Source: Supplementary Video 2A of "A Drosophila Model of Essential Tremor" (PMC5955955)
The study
The authors made transgenic Drosophila that express a human potassium channel subunit, Kv9.2, in all neurons (Elav-Gal4 driver). The subunit is either wild type or carries D379E, a variant found in a family with an inherited neurological disorder. They test what each does to behaviour, lifespan, sleep and the electrical activity of neurons.

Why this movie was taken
It belongs to the ether test, in which adult flies are anaesthetised with ether and their bodies and appendages are examined. It is an ordinary colour view with no fluorescent marker; the yellow is the background and lighting. Two adult flies are in view, in separate round wells, one left and one right. A line of text at the bottom edge is cut off and unreadable. It is not certain whether these flies carry the wild-type or the D379E subunit, or whether the two flies share a genotype; a control cannot be ruled out. Frame interval, duration and scale are not given.

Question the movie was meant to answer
What, if anything, do the flies' bodies and appendages do under ether, and do the two flies differ?

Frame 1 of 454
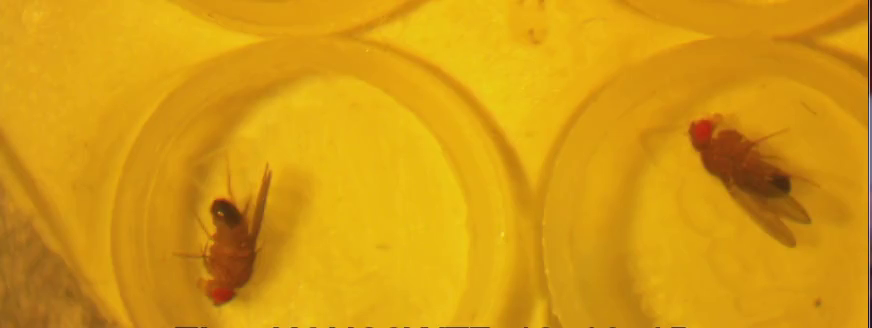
Each fly's legs are driven by motor neurons in the thoracic ganglia of the ventral nerve cord, which normally fire in coordinated patterns to hold the body upright and walk. After each spike, voltage-gated potassium channels repolarise the membrane and limit transmitter release. Kv9.2 is known as an electrically silent subunit: it does not conduct alone but joins Kv2 channels and alters their gating. In flies its likely partner is Shab, the Kv2 homologue, so either human version could change neuronal excitability. Ether exposes such changes because it suppresses coordinated behaviour; normal flies become largely still, whereas in other work potassium-channel mutants such as Shaker, Hyperkinetic and eag shake their legs under it. The test is whether these legs stay quiet or shake.

Both flies have apparently lost postural control, consistent with anaesthesia: they lie tipped over, with legs projecting free of the floor rather than bearing weight. The right fly lies on its side, legs out on one flank and wings slightly parted on the other; the left fly holds its wings together beside its body. The dark, blunt abdominal tips suggest both are males. A still image cannot separate a limp leg from one caught mid-shake, so neither excitability nor a genotype difference can be judged yet.

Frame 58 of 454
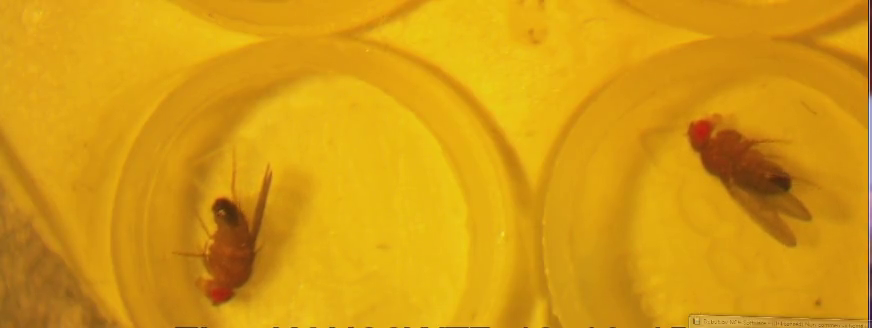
The leg motor circuits of both flies are active although posture and locomotion are suppressed. The right fly's head, thorax and wings stay put while its legs move on their own. The leg standing out from the thorax, probably a middle leg, folds back toward the abdomen, straightens out again near frame 52 and begins to fold once more. A hind leg withdraws across the dark abdominal tip and projects past it again, twice. Return to full extension means the fold was not a limp collapse.

The left fly is not quieter. Its leg between abdomen and wings, probably a hind leg, swings from the wings toward the abdomen and flips back about nine times, every five to six frames, while its trailing hind leg tilts by some 15 degrees. The leg held out sideways barely moves. Such a regular beat needs recurrent bursts to alternating muscles, not sagging under ether. In other work, quiver flies, with reduced potassium current, got their name by quivering under anaesthesia (PMC4735452), so weakened repolarisation would fit, but light ether could look similar. Each beat is caught in only three or four different images and no clock is given, so the true rate is unknown and may be higher.

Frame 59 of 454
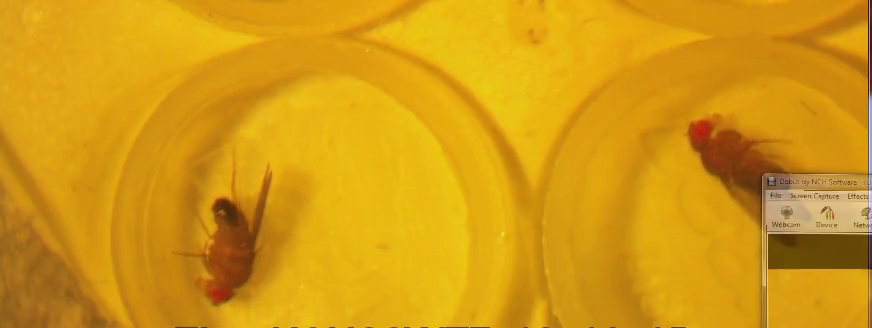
This step cannot show whether either fly's motor output changed. The left fly's image essentially repeats the previous one, legs included, so its stillness reflects a repeated frame and not a silent motor circuit. The right fly's head, thorax and the leg projecting back from the thorax also hold their positions, but one repeated frame cannot show that its leg motor neurons have stopped; the beat seen so far in the left fly's leg lasts five to six frames.

The recording program's window now covers the right fly's abdomen, wing tips and hind legs, so activity there cannot be judged. The movie is therefore a capture of a screen, in which repeated frames can make a shaking leg appear to pause.

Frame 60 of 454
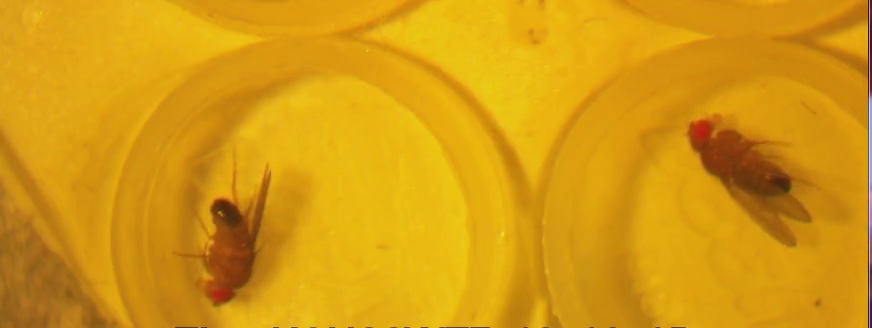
The left fly's leg motor circuit fires another beat in this step. Its leg between abdomen and wings, which had been folded against the abdomen, now stands away beside the wings, while the trailing hind leg, the sideways leg and the wings stay nearly in place. This is the quick return stroke seen repeatedly before the window appeared, so the rhythm has not stopped.

The right fly's head, thorax and outstretched leg hold their positions. With the window gone, its dark abdominal tip, parted wings and a hind leg projecting past the abdomen are visible again; because they were hidden, their reappearance is not evidence of movement.

Neither fly has righted itself, so postural control still appears suppressed, presumably by ether. The left fly's legs continue from where they were before the window, so the window was a passing overlay and the footage has not restarted.

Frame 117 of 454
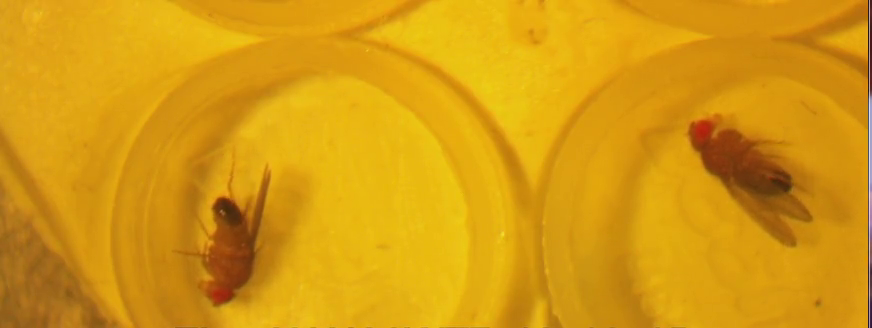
Leg motor circuits are active in both flies while posture stays suppressed. In the left fly, the leg between abdomen and wings keeps its regular beat, about eleven swings toward the abdomen and back, every five to six frames. The trailing hind leg moves more slowly, swinging at its far end and bending partway along from about frame 103, so that it now looks kinked. The leg held out sideways barely moves apart from a brief jerk then, and the body and wings stay almost in place. One leg therefore beats while its neighbours hold or drift, which suggests that the rhythm is generated locally, leg by leg.

The right fly's movements are slower and less regular. Its hind leg projects past the dark abdominal tip, withdraws and extends again, each position lasting from about six to fifteen frames, and its outstretched leg stays raised for long stretches with a few brief dips.

Recurrent motor-neuron bursting, perhaps from altered potassium-channel repolarisation, would fit both patterns, but so would light anaesthesia. Shaking in both flies would not reveal their genotypes.

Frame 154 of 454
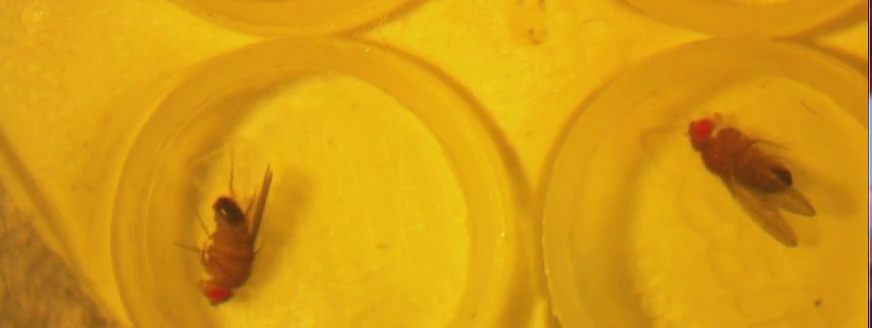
Both flies' leg motor neurons keep driving repeated movements without restoring posture. The right fly's hind leg projects past the dark abdominal tip, withdraws and extends again, three times out in all, then clears the tip. The leg standing out from the thorax rises sharply near frame 126 and ends lower and bent. Head and thorax stay in place, so these legs are moved by their own muscles, and the returns fit recurrent bursts better than one slow relaxation.

The left fly is at least as active. The leg between its abdomen and wings keeps beating about every six frames, and its sideways leg, almost fixed until now, swings roughly 15 degrees toward the abdomen and largely stays there, with jerks near frames 126 and 138 when the body also rolls briefly. A sustained new leg angle could come from maintained contraction, or from the body settling as it rolls.

Weakened repolarisation in motor circuits could sustain this activity, but the movie records no spikes, and uneven ether depth could produce the same differences. Neither genotype can be inferred.

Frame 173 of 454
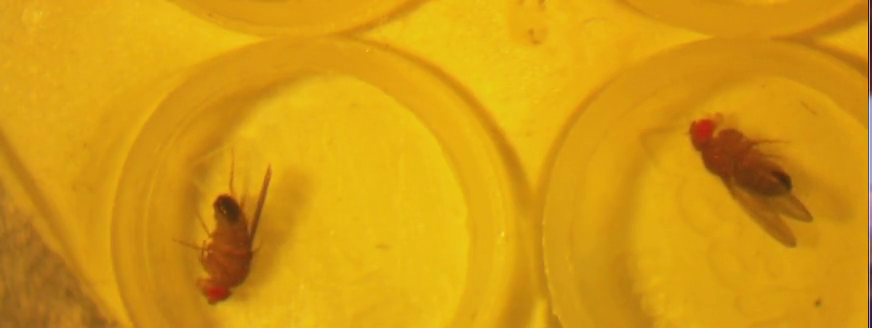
The right fly's motor circuits extend two legs together, then separate them. After a brief quiet spell, near frame 160, the leg standing out from the thorax straightens away from the body in the same step as a hind leg sweeps across the dark abdominal tip and projects past it. The hind leg clears the tip about four frames later, but the thoracic leg stays raised, dips, rises a second time on its own and lowers by the end. The common onset could mean shared drive across thoracic segments, but the second, solitary rise shows that the thoracic leg does not need the hind leg, so coincidence is possible.

The left fly's trailing and sideways legs move only slightly, but the leg between its abdomen and wings continues to beat, about every five frames. One fly thus shows intermittent extensions and the other a fairly steady beat. Neither rights itself, and ether depth could explain the contrast as readily as a Kv9.2 effect.

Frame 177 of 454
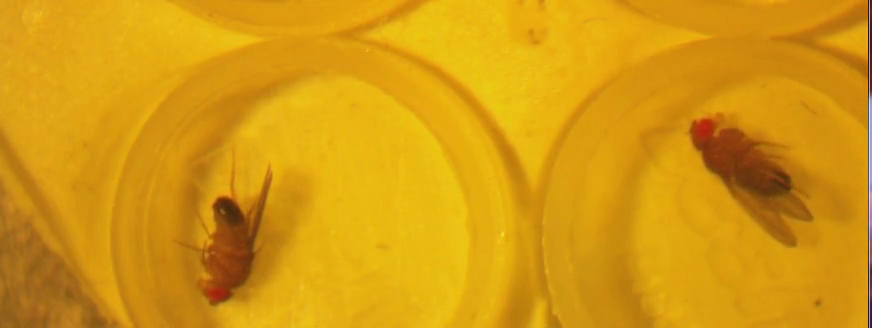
Leg motor neurons in both flies are active within this short stretch, and posture stays lost. In the left fly, the leg between abdomen and wings flips from the abdomen to lie as a distinct dark limb beside the wings. This is the quick stroke of the beat it has kept up for many cycles, not an isolated twitch, and the apparent hold afterwards covers only two or three frames of nearly unchanged image. Its trailing hind leg and sideways leg keep their positions, and the abdominal tip shifts only slightly.

In the right fly, a hind leg again crosses the dark abdominal tip and projects past it, while the thoracic leg, already lowered, changes little. This hind leg can therefore move without the thoracic leg, which weakens the suggestion of shared drive across segments.

Altered repolarisation or light anaesthesia could each explain both patterns.

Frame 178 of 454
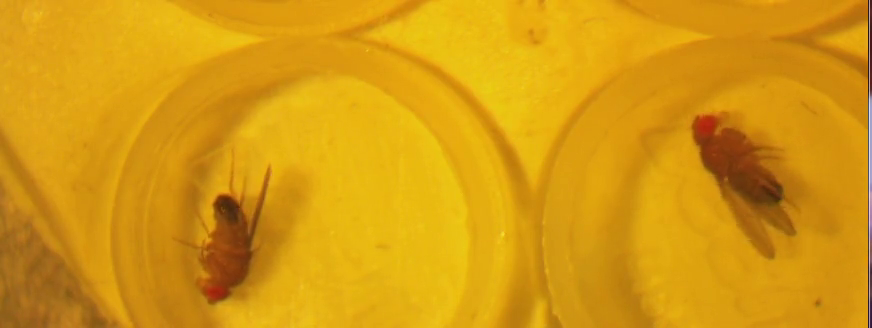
The right fly's motor activity now appears strong enough to move its whole body, though it remains on its side. In this single step the thorax, abdomen and both wings pivot together about the head end by roughly twelve degrees, away from the outstretched legs, and the spread between the wings is unchanged, so this is not a wing movement. The legs standing out from the thorax largely keep their direction instead of turning with the body. Probably leg muscles contracted and pushed against the floor, perhaps through legs hidden underneath. The wells stay fixed, so the camera did not move.

The left fly moves in the same step: its body rolls slightly, its wings narrow, and the leg that lay beside them now stands midway toward the abdomen, a further stroke of its beat.

Until now the right fly's activity was almost confined to its legs. A strong motor burst fits, but movement of both bodies in one step also leaves room for a disturbance of the plate or a gap in the recording.

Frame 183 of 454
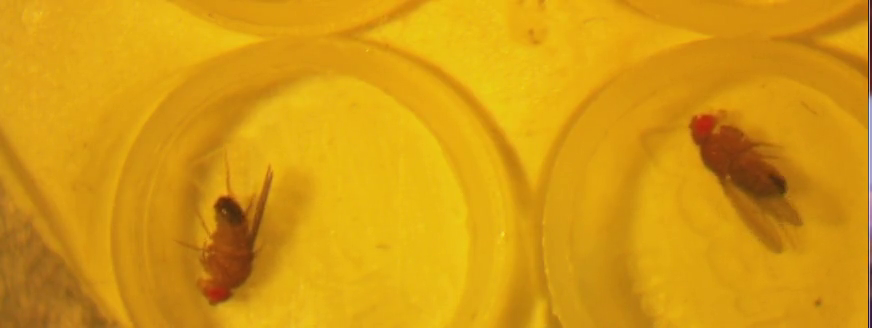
The right fly's motor circuits move the trunk again shortly after the pivot. For about four frames its body, wings and legs hold still, though repeated frames mean this pause contains only two new images. Then, in one step, the hind leg lying across the abdominal tip and projecting past it leaves that position, and the abdomen and wings swing about four degrees toward the outstretched legs, which change little. A fast hind-leg contraction pushing on the floor or wings would explain both movements. Faint streaks between the wing tips at that moment may be residue of the image, so they are not good evidence of a swept leg. So short a pause cannot separate bursts from a steady tremor.

The left fly moves one step earlier: its body rolls back, the leg between abdomen and wings reappears beside the wings, and then its trailing hind leg tilts and bends. Because the flies start in different frames while the wells stay fixed, one plate jolt is less likely for this movement. Weakened repolarisation or light ether could still explain both, and neither fly is righting itself.

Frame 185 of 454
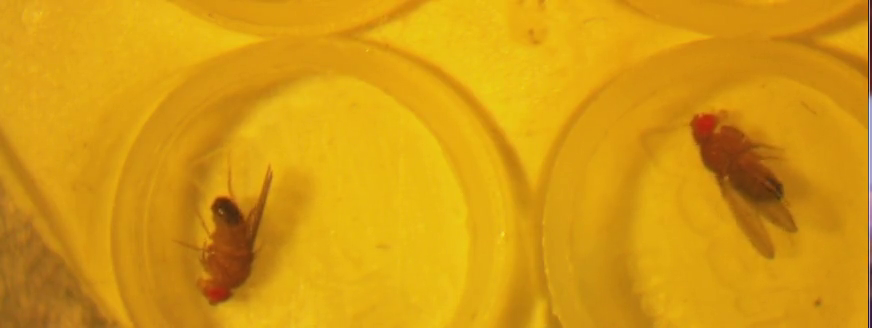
The right fly's trunk reverses the jerk almost at once. In one step the abdomen and both wings swing about four degrees back, away from the outstretched legs, which hardly move, and a hind leg lies across the dark abdominal tip again. The frame before it only repeats the previous image, so no real pause between jerk and return is shown. The leg's return alongside the trunk supports a link between the two. Probably the muscle that pushed the body relaxed, or its antagonist contracted, so the movement is part of a back-and-forth cycle and not a step toward righting. Passive recoil of the bent wings or legs could also contribute. The faint streaks beside the wings mostly fade with the return.

The left fly's abdominal tip tilts slightly away from its wings and its trailing hind leg tilts slightly toward them, small compared with its earlier strokes. Neither genotype nor ether depth can be separated.

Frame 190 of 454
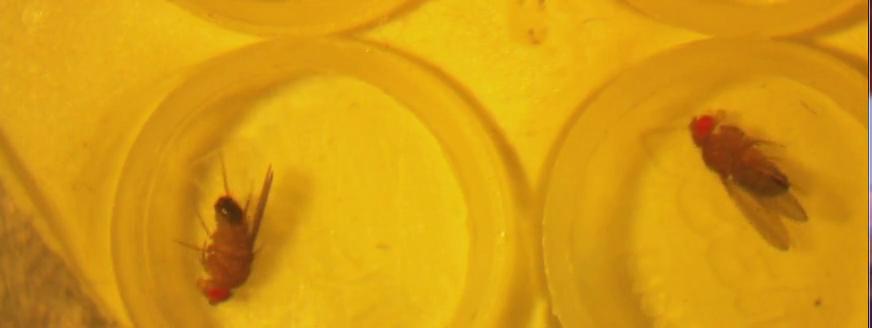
The right fly's motor circuits appear to drive the trunk again, turning the earlier jerk and return into a repeated back-and-forth movement. In one step the abdomen and both wings swing about six degrees toward the outstretched legs, the same direction as the first jerk, leaving the body some five degrees short of its orientation before the pivot. The wings keep their spread and the foremost of these legs changes little, so this is trunk rotation, not wing opening. Passive recoil could explain the earlier return but hardly this renewed swing, so another leg contraction pushing on the floor is likelier. The hind leg still lies along the abdomen but no longer stands out against the dark tip.

The left fly's trailing hind leg tilts several degrees away from its wings, mostly in the same final step. That shared timing leaves a small plate disturbance possible. The stillness before the swing holds only one new image, so it says nothing about bursts versus tremor. Neither fly is righting itself.

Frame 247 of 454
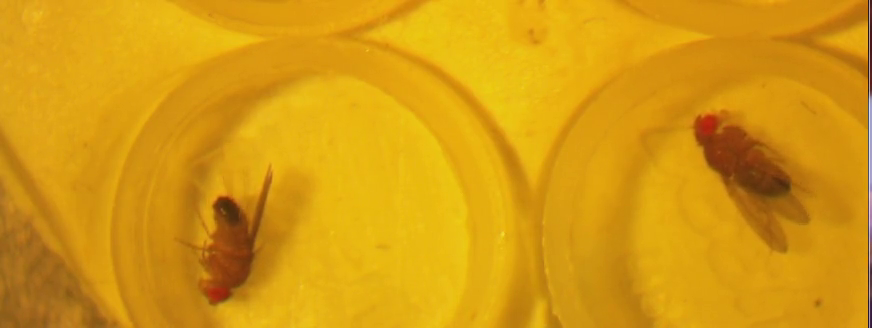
A regular rhythm now spreads to a second leg of the left fly. Its trailing hind leg, which had mostly drifted, swings slowly away from the wings and snaps back toward them about nine times, roughly every six frames and through some 8 to 14 degrees. The leg between abdomen and wings beats with it, and from about frame 221 the two legs return within a frame or two of each other. Such matched timing suggests that their motor neurons share a rhythmic drive in the thoracic ganglia. The body holds nearly still, so the legs are not being shaken by the trunk. With about four different images per beat, the true rate may be higher.

The right fly's trunk makes one more jerk of about five degrees near frame 205, then only small shifts about every five frames. A hind leg soon projects past the dark tip and stays out for most of the interval, while the legs standing out from the thorax fold gradually toward the abdomen. That slow fold could be maintained flexor contraction or loss of extensor tone.

Leg activity persists in both flies without righting, but this cannot separate altered repolarisation from light ether, or identify either genotype.

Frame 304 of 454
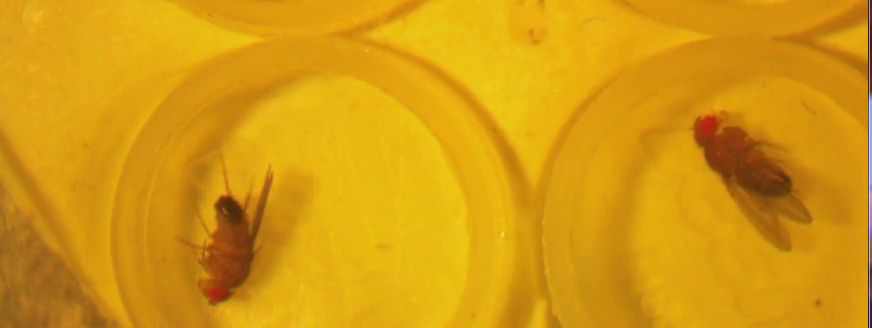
Both flies' motor circuits keep cycling their legs. The left fly shows the clearer rhythm: its trailing hind leg swings away from the wings and snaps back about nine times, every six to seven frames, now through about 15 degrees, and the leg between abdomen and wings keeps time with it. The beat has slowed a little while each swing has grown, so it shows no sign of fading.

In the right fly, a leg that had folded toward the abdomen stands out from the thorax again from about frame 254, straightens further by mid-interval, then lowers by the end, which shows that its extensor muscles still receive drive and that the fold was not permanent. The hind leg withdraws from beyond the dark abdominal tip, crosses it briefly twice, projects well past it from about frame 272 to 298, then lies across it again. The two legs are extended together in the middle but not at the start, so they are probably not locked to one rhythm. The trunk stays almost still apart from small shifts about every five frames, a different pace from the left fly's beat, which argues against one vibration shaking both.

This fits excitable motor circuits, but light ether remains possible.

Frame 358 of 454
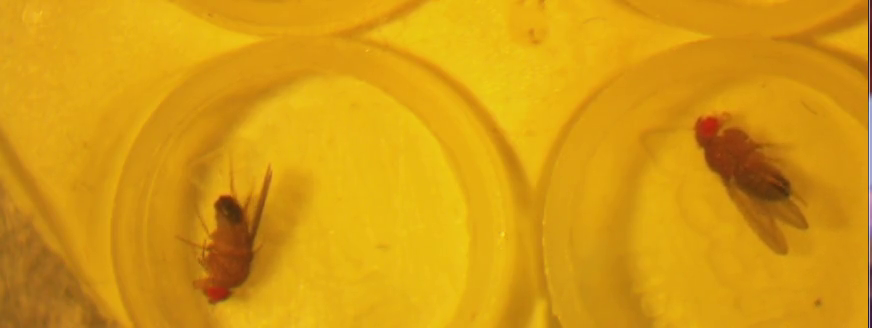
The left fly's motor activity now reaches its mouthparts. From about frame 346 its proboscis extends from the head and is still out at the end of the interval. In other work proboscis motor neurons lie in the subesophageal zone of the brain (PMC5315463), so motor drive is not confined to the thoracic leg circuits; ether need not have silenced the brain, although nothing here shows what triggered the extension. Its trailing hind leg keeps beating meanwhile, about eight swings through some 15 to 18 degrees, every six to eight frames, with the leg between abdomen and wings sweeping onto the abdomen in the middle.

The right fly's hind leg projects past the dark abdominal tip three times and withdraws between, so opposing muscles are probably recruited in turn. The leg standing out from the thorax is low during the first extension, rises during the second, and rises again just before the third, then lowers. That changing relationship weakens the idea of one fixed rhythm. The right fly's trunk stays nearly still until about frame 350, then abdomen and wings swing some three degrees away from the outstretched legs.

Neither fly rights itself, and persistent activity cannot separate a channel effect from light ether.

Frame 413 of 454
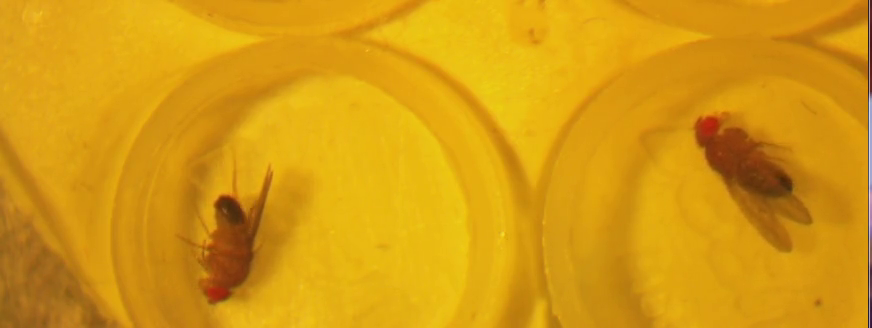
Both flies' motor circuits keep their separate patterns. The left fly's proboscis draws back over about the first ten to fifteen frames, so its extension was a single brief act and not a lasting loss of tone. Its trailing hind leg beats about eight times, every seven frames or so and through some 15 to 20 degrees, with the leg between abdomen and wings in step, while the body stays nearly still.

The right fly's hind leg is out for a long stretch, withdraws near frame 385, extends and withdraws again, extends once more near frame 408 and has cleared the tip by the end. The leg standing out from the thorax rises more than once during the first extension and once during each of the next two; in the last, both legs extend in the same step. It lies low and bent when the hind leg is in. Loosely coupled circuits, sometimes aligned and sometimes not, would fit this, though coincidence is possible. The trunk and wings barely move, so these are leg movements.

The left fly's legs are thus the more regular and the right fly's the more irregular, with no sign of fading in either. Weakened repolarisation could sustain such activity, but light ether remains possible and genotype unknown.

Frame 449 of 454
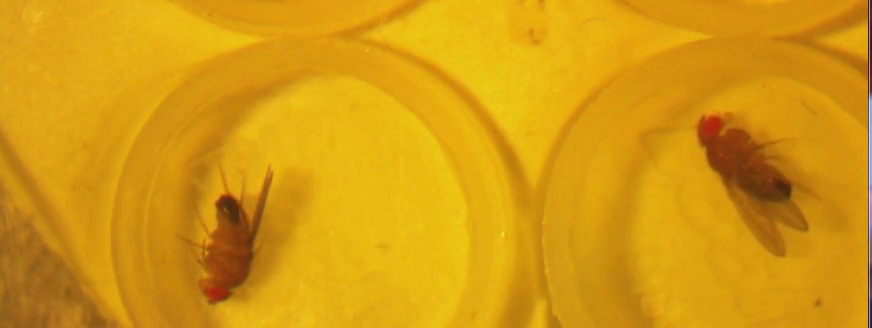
The left fly's leg rhythm is slower and larger than when it began: the trailing hind leg swings about 20 degrees away from its wings and snaps back every seven to eight frames, about five times here, with the leg between abdomen and wings beating beside it. A beat that widens as it slows is not a dying twitch; it could follow ether wearing off, or a change in how quickly the motor circuit recovers between bursts.

The right fly's motor circuits keep cycling its legs too, with the hind leg leading. It first crosses the dark abdominal tip and withdraws while the thoracic leg stays low. It then extends again near frame 430 and remains out while the thoracic leg rises and straightens, dips and rises again, staying raised at the end. One hind-leg extension without the thoracic leg and one accompanied by several rises fit loosely coupled leg circuits, not a single locked rhythm. The abdomen and wings also drift a few degrees away from those legs.

Neither fly rights itself. Weakened potassium-channel repolarisation could sustain this activity, but light ether remains possible; the movie cannot assign either genotype or a Kv9.2 effect.

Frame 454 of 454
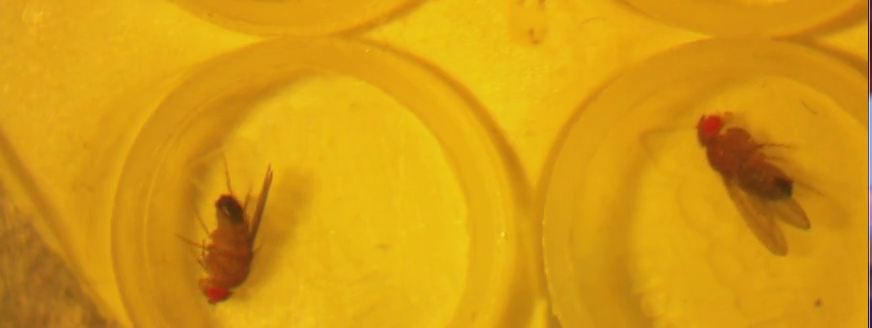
Motor neurons in both flies still drive their legs as the movie ends, and posture is not recovered. In the left fly, the trailing hind leg snaps about 20 degrees toward the wings in the first step and then swings steadily back, as the leg beside it flips to the wings: one more full-sized beat of the rhythm, cut off by the end of the movie. The right fly's thoracic leg drops from its raised position over about two frames, then lifts slightly and holds, while its hind leg stays out past the dark abdominal tip. Extension therefore ends sooner in one leg than in the other, again fitting loosely coupled leg circuits. The drop could be flexor contraction or simply loss of extensor drive.

Over the whole movie both flies move their legs under ether, the left fly with a regular beat and the right fly with irregular extensions and occasional trunk jerks. This resembles leg shaking reported in potassium-channel mutants, but without genotypes, ether depth or a time scale it cannot be assigned to wild-type or D379E Kv9.2.

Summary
Leg motor neurons in the thoracic ganglia drive leg muscles, and potassium channels limit how long and how often they fire. Kv9.2 is silent alone but modifies Kv2 channels (Shab in flies), so it could alter that limit. Ether suppressed posture in both flies: they lay tipped over from frame 1 to 454 and neither righted itself or walked. Their legs did not stay still. In the left fly, the leg between abdomen and wings beat from about frame 8 to the end, and the trailing hind leg joined at the same pace from about frame 190. The beat slowed from roughly one per 5.5 frames to one per 7.5, while the trailing leg's swing grew from about 10 to 20 degrees. In the right fly, a hind leg and a thoracic leg extended and withdrew at irregular intervals throughout. Its trunk pivoted about 12 degrees at frame 178 and swung back and forth by 4 to 6 degrees between frames 183 and 190, probably because legs pushed on the floor, and never fully returned. The left fly also extended its proboscis once, from about frame 346 to 370. Activity had not faded by the end. The overlay near frame 59 did not interrupt the action.

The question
Partly answered. Under ether both flies lose posture but keep moving their legs. They differ in kind more than in amount: the left fly shakes two hind-placed legs in a regular beat, while the right fly makes irregular leg extensions and trunk jerks. This resembles the leg shaking of potassium-channel mutants; quiver flies, with reduced potassium current, were named for quivering under anaesthesia (PMC4735452). In the paper's companion ether clip (2B) one fly is almost still and the other makes much smaller movements than these two, so vigorous shaking is not inevitable in this kind of test, but its genotypes are not known here. Rates can be given only per frame, and repeated frames mean that the true rate could be higher. The movie does not show whether wild-type or D379E Kv9.2 causes the shaking, because genotypes and ether depth are unknown and no identified control is present.

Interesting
First, the left fly's two beating legs keep the same pace from about frame 221 and slow together, while the right fly's small trunk shifts stay near one per five frames. A shared rhythmic drive to the left fly's legs would explain this, and the different paces argue against one vibration shaking both flies. Confidence is moderate, because each beat holds only about four different images. High-speed leg tracking with paired motor-neuron recordings would test it.

Second, the right fly's thoracic and hind legs sometimes extend together (near frames 160 and 408) and sometimes separately (frames 174–177, 418–423), and its largest trunk swings fall at frames 178–190. Loosely coupled leg circuits, with occasional bursts strong enough to push the floor, would fit. Confidence is low: both flies moved at frame 178, so a plate disturbance or gap in recording is possible. Filming from below with timestamps, and suspending flies so legs touch nothing, would separate these.

Third, leg movement and one proboscis extension occur without any righting. Proboscis motor neurons lie in the subesophageal zone of the brain (PMC5315463), so motor activity may persist in brain as well as thoracic circuits while postural control is lost. I am confident of the dissociation, less so of the cause. Controlled ether doses in decapitated and intact flies, including driver-only controls, would show whether thoracic circuits suffice.

